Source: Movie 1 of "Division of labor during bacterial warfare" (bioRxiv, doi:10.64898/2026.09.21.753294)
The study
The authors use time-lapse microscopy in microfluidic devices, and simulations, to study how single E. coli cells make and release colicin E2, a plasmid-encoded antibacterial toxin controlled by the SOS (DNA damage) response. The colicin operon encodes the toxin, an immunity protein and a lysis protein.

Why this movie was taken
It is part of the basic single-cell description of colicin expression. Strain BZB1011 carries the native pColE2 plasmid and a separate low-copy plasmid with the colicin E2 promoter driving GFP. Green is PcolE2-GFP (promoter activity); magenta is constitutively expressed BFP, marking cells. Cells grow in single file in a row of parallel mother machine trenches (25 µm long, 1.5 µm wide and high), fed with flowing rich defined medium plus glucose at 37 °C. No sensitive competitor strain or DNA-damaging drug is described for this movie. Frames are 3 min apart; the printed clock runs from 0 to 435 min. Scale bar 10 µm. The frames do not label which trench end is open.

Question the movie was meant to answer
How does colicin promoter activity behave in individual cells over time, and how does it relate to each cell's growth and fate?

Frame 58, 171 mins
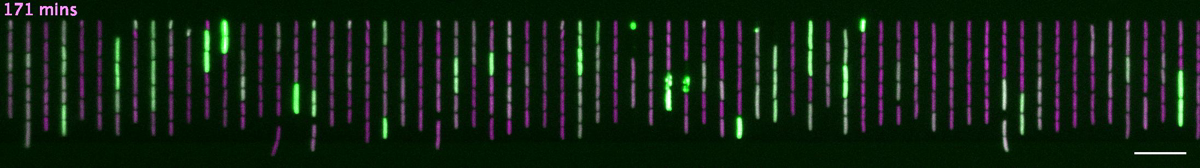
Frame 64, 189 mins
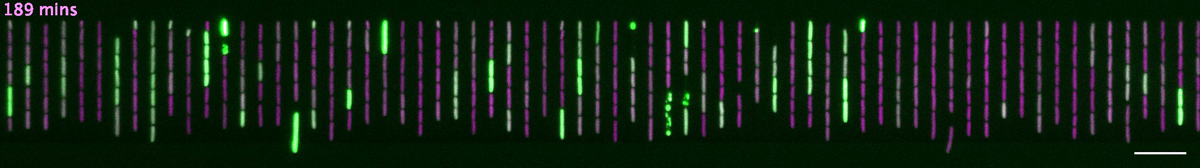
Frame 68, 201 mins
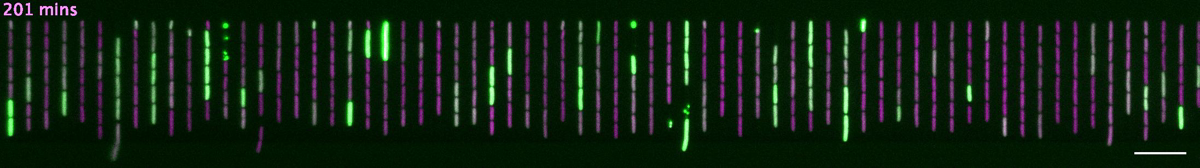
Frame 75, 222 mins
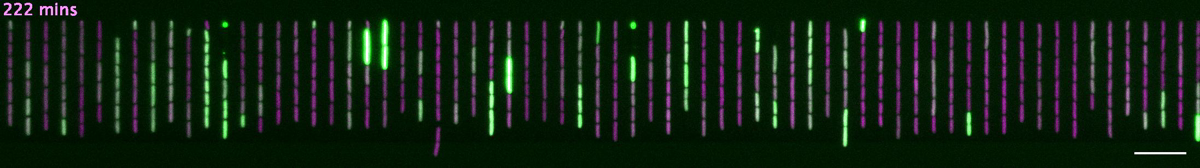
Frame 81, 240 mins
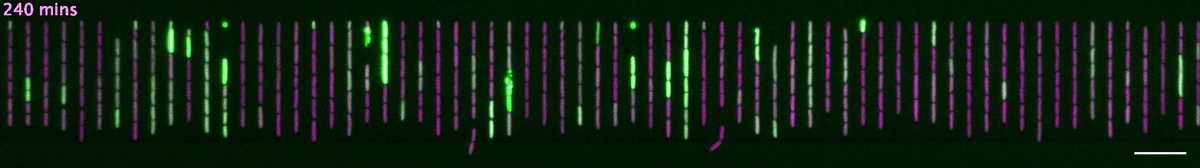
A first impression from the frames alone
An extremely bright, wide producer outlives a matched neighbour, divides and founds a whole bright lineage that later fires again. Frames: the trench-22 cell ramps by about 174 min and becomes wide and intense. It clefts by 216-222, forms a chain of compartments by 240-246, and the file is narrow bright cells by 300 and grey by about 390. The trench-21 cell fires about 20 min later, shows no cleft and collapses by about 231. By 420 a cell in the survivor file brightens moderately again and is intact at 435. Known: the lysis gene is in the colicin operon, so strong firing should load lysis protein. Inference: promoter activity and lysis can uncouple. Options are low lysis-protein translation, a tougher envelope, partial plasmid loss, or a heritable lysis-gene or pColE2 mutation. A mutation predicts that all descendants would fire strongly without lysing.

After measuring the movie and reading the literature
A brightly firing toxin-producing cell survived and divided
One E. coli cell (1 of 22 scored at that brightness) lit up its toxin promoter as strongly as cells that burst, yet it switched off and divided into a file of descendants that diluted its fluorescence; the source paper plots such survivors, but we found no description of their recovery.

What decides the cause was not measured: plasmid copy number, lysis protein and the descendants' sequence are all out of reach of this movie. What follows is one cell's behaviour plus an inferred reason.

The event is real. A cell at the closed end of one trench switched on its colicin promoter at 168-174 min, swelled, cleft by about 213-222 min and became a file of separate cells. The cell next door fired about 20 min later and collapsed by 231 min.

Green is clipped in both, so I measured the unclipped glow beside each cell. The survivor peaked at 68.7 units. Of 21 scored cells that lysed (42-129), nine peaked lower. Eleven other firing files that lived reached only 17-30. So 1 of 22 scored cells in the lysing range survived. Seven further bright lanes left the view, were intact at the end or had unclear fates, so this is not a survival rate. Glow from the neighbour also adds to later values, though it was still dim when the survivor peaked.

The 'bright lineage' needs a correction. From about 200 to 282 min summed glow stayed flat while length tripled: production had stopped and descendants diluted inherited GFP. Doubling times were 52-62, then 45 min, against a usual 38 min. The late 'firing again' was far below lysing level and cannot test heritable resistance.

The paper already plots such cells. Fig 1E-F shows living and lysing cells overlapping. Fig 1G has a grey non-lysing trace peaking near 6,300 at about 190 min, close to this cell's timing; identity is inference. The authors attribute the blurred threshold to reporter and operon on separate, independently fluctuating plasmids, and the overlap vanishes in single-plasmid Fig 1M.

Some evidence goes against that account. Two living single-plasmid cells lie in the lysing range in Fig 2E, and a grey trace climbs late in Fig 1L; both may be cells not yet lysed. Movie 2 had only four clear lysers, and its one recovering file had already divided at frame 1.

I favour, at about 55%, a transient pulse in a cell whose GFP overstated its lysis-protein output. A probabilistic threshold or CsrA repression of the lysis gene, known to leave low-copy cells unlysed (PMC5916893), remain open; mutation is untested. What is left as new, in the passages read, is one cell's recovery and refilling of its trench.

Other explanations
(1) CsrA brake on lysis-gene translation, about 18%. For: in PMC5916893, 67% of low-copy S_REP2 cells did not express cel and so did not lyse. Against: strains carrying native pColE2 show only about 4 min cea-cel delay. Low pColE2 copy would merge this with the best explanation. Untested here.
(2) Graded, probabilistic threshold without mismatch, about 19%: the pulse ended before commitment. For: 9 of 21 cells lysed at a lower peak, the survivor kept growing, Fig 2E has survivors in range. Against: the single-plasmid lysis curve is much sharper (n about 15 versus 6), and the survivor's total signal was third highest of 22.
(3) Plasmid loss or heritable lysis-gene/pColE2 mutation, about 5%. Untested: 0 descendants fired at lysing strength again. The file returned to the ordinary grey state.
(4) Clipping or glow artefact making a dimmer cell look matched, about 3%. Against: unclipped halo, summed signal, and a near-matching raw-intensity trace in Fig 1G.

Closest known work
Nearest: the source preprint (opened) - same strain, reporter and device; survivors in the lysing range are plotted. Left as new: only that one such cell regrew, divided and refilled its trench while diluting its GFP.
PMC5916893 (opened, passages): same operon, BZB1011; low plasmid copy leaves 67% of cells without lysis-gene expression. Differs: mitomycin C, reporter-only strain, no recovery lineage.
PMC5292716 (opened, passages): daughters of colicin expressers switch off, expression changes with division, expressers grow slowly. Differs: not matched to lysing-level peaks.
PMC7372221 (opened, passages): same PcolE2-gfp reporter in BZB1011; cells unable to self-lyse fire and then fail to divide under a competitor toxin. Differs: here firing is spontaneous and the cell divides.
PMC4353708 (opened, passages): cea and cel in single cells; release tied to lysis-gene expression rather than a colicin threshold. No survivor lineage found.
PMC2994835, PMC4675545: search results only, not opened.

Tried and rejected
Core green intensity as a match: clipped in both cells. First lane-tracking script failed on a library argument, rewritten. Continued firing by descendants: rejected, summed proxy flat while length triples. Late firing as a resistance test: too weak. Movie 2 recovering file as a second case: its visible signal is below the lysers and its peak is off film. Correction on re-check: the survivor's summed signal is third highest of 22, and the Movie 2 file's halo is about 3-10; an earlier draft misstated both. Movies 3-6 not opened: 3-5 are growth-chamber assays and 6 uses ciprofloxacin.

